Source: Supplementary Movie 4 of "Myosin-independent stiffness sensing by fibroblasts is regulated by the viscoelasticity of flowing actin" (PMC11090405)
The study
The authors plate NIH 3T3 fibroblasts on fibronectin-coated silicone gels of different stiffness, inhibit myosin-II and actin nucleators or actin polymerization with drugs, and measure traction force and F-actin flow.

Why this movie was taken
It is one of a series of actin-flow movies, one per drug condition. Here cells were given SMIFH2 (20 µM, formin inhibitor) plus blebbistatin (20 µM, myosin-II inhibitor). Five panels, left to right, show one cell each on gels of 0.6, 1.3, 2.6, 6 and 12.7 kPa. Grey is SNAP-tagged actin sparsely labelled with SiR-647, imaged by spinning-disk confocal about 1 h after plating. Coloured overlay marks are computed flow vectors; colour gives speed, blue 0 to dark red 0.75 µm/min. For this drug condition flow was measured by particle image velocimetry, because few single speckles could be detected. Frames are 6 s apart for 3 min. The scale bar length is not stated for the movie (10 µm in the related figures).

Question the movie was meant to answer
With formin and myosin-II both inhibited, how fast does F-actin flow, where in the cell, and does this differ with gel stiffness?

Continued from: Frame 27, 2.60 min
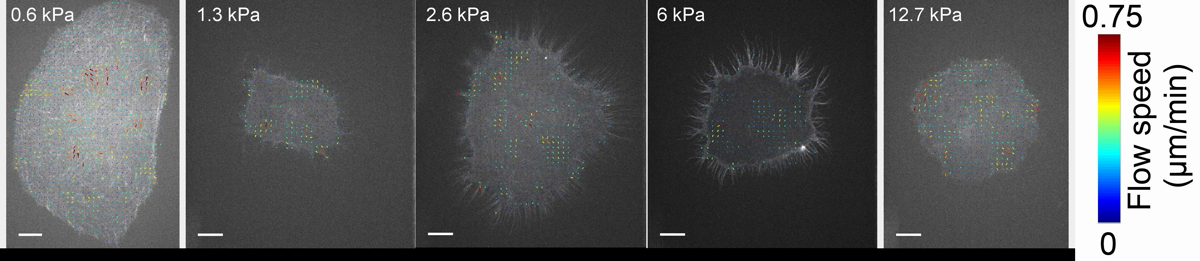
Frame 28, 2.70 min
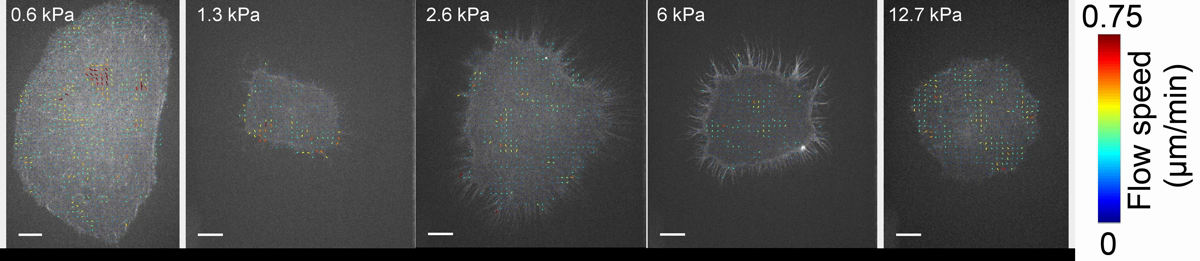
Residual actin assembly without formins or myosin-II still leaves all five networks in place over 6 s. On 12.7 kPa, the outline and faint central actin haze hold position while cell and background dim together, so filaments were not lost. The small right-margin group persists, and with slower vectors inside the lower right margin it keeps weak, perhaps Arp2/3-driven edge flow possible. The orientations are mixed, though, and successive estimates may share frames. The fast vectors at the upper left margin slow markedly, so flow there was not steady.

On 0.6 kPa, the fast cluster already present in the upper interior becomes denser while the lower cluster left of centre vanishes. Without contraction, such isolated patches are probably matching error. On 1.3 kPa, the upper-margin vectors vanish and those near the lower left and lower right margins strengthen. The 6 kPa interior gains moderate vectors as its rim and spikes stay still. No stiffness trend emerges.

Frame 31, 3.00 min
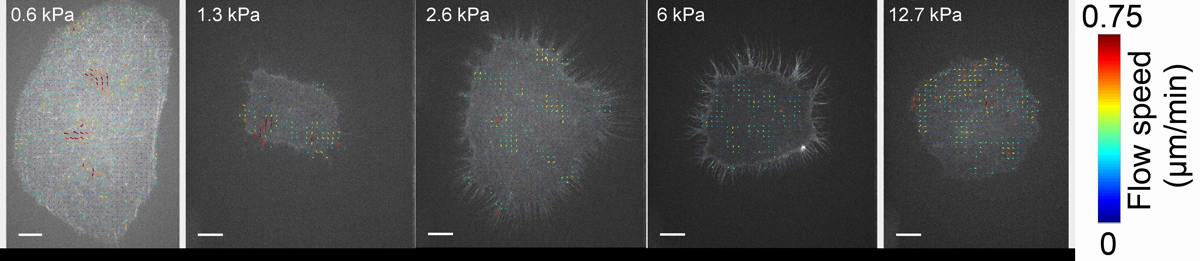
Actin assembly that survives without formins or myosin-II still causes no visible rearrangement over these 18 s, as cell and background on 0.6 kPa brighten together. Slow change has added up on that gel, however. Since the start, the 0.6 kPa margin has retreated by about 0.4 µm around most of its outline, the straight edge included, and its peripheral meshwork has drawn slightly inward with it. The other four outlines have moved little or not at all. Assembly at the soft-gel edge therefore probably no longer balances inward movement, or its adhesions hold less firmly; neither is labelled.

The velocity maps change by 2.80 min, then stay identical in every cell while brightness fluctuates. The last estimate is therefore probably carried forward, so its final persistence is not evidence of sustained flow. The matching vectors in the first two frames suggest similar handling at the start.

In that last estimate, the 0.6 kPa cluster left of centre returns strongly amid slow neighbours, which is hard to reconcile with a connected, uncontracted meshwork. Faster vectors appear at the lower left margin on 1.3 kPa, the upper margin on 2.6 kPa and the upper left of 12.7 kPa. The 6 kPa rim and spikes stay still. Organised inward movement was found only on 0.6 kPa, mainly early, so there is no graded stiffness trend.

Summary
Fibroblast actin normally flows inward because polymerization pushes it back from the edge membrane while myosin-II pulls it; integrin adhesions resist this flow and pass force to the gel. With formins and myosin-II inhibited, the expected remaining driver is edge assembly, probably by Arp2/3. In other 3T3 fibroblasts, blebbistatin alone slowed rearward movement at the edge only slightly (PMC5299216).

From 0.00 to 3.00 min all five networks kept their overall arrangement. Only the 0.6 kPa cell moved in an organised way. In the first 0.6 min its peripheral meshwork crept inward, fastest at the upper end and lower tip, slower at the left margin and hardly at all beside the straight edge; then most of this flow faded. Its margin retreated by about 0.4 µm over 3 min, while the other four outlines stayed nearly fixed. On 6 kPa the bright actin focus and the spikes stayed put.

Other fast vectors came and went without visible matching actin movement, including the 2.6 kPa upper patch at 1.10 min and the 0.6 kPa interior band at 1.80 min. Many were probably velocimetry error, increasingly so inside the 0.6 kPa cell as the movie went on. Vector maps a few frames apart share data, and the last was carried forward after 2.80 min.

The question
The movie answers this partly (speeds take the scale bar as 10 µm). Typical vector speeds are low, with medians of about 0.16 to 0.23 µm/min in all five cells, and some of that is probably noise. On 0.6 kPa the meshwork moved inward at about 0.7 µm/min at the upper end at 0.1 to 0.4 min and 0.15 µm/min after 0.6 min; the lower tip fell from about 0.5 to 0.2 µm/min, and the left margin from 0.2 to mostly below 0.1. The share of fast vectors in its rim fell from about 24% to 4%. On the other gels average inward movement in the rim was within about 0.05 µm/min of zero, although the 12.7 kPa lower margin crept locally at up to about 0.35 µm/min. The 6 kPa focus moved less than about 0.2 µm in 3 min, but it may be anchored.

Where flow is clear, it is peripheral. The softest gel stands out, but there is no graded trend from 1.3 to 12.7 kPa. With one cell per gel, and the soft-gel cell also the largest, this may be cell-to-cell variation and does not settle whether flow depends on stiffness.

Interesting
First, the 0.6 kPa cell flows early and slowly retracts although myosin-II is inhibited. Weak adhesion on a soft gel, failing edge assembly, membrane tension or residual myosin activity could each explain it. SMIFH2 also inhibits non-muscle myosin 2A, half-maximally near 50 µM in vitro (PMC8121067), so at 20 µM it might add to blebbistatin but is not a clean formin block. I am confident of the early flow and fairly confident of the retraction. Many cells per gel, with CK-666 added and paxillin imaged, would test the cause.

Second, radial actin spikes persist on 2.6 and 6 kPa despite formin inhibition, without clear growth or shortening. They could be retraction fibres, or filopodia stalled or maintained by other assembly factors such as Ena/VASP. I am confident they persist, not of their identity. Imaging membrane, fascin and VASP through drug addition would test this.

Third, the straight, actin-rich edge on 0.6 kPa survives myosin-II inhibition and shows little inward flow beside it, though it retreats slowly with the rest of the margin. Crosslinked bundles, membrane tension or residual myosin activity could maintain it. Laser cutting the edge and measuring recoil, alongside phospho-myosin staining, would separate tension from passive structure.

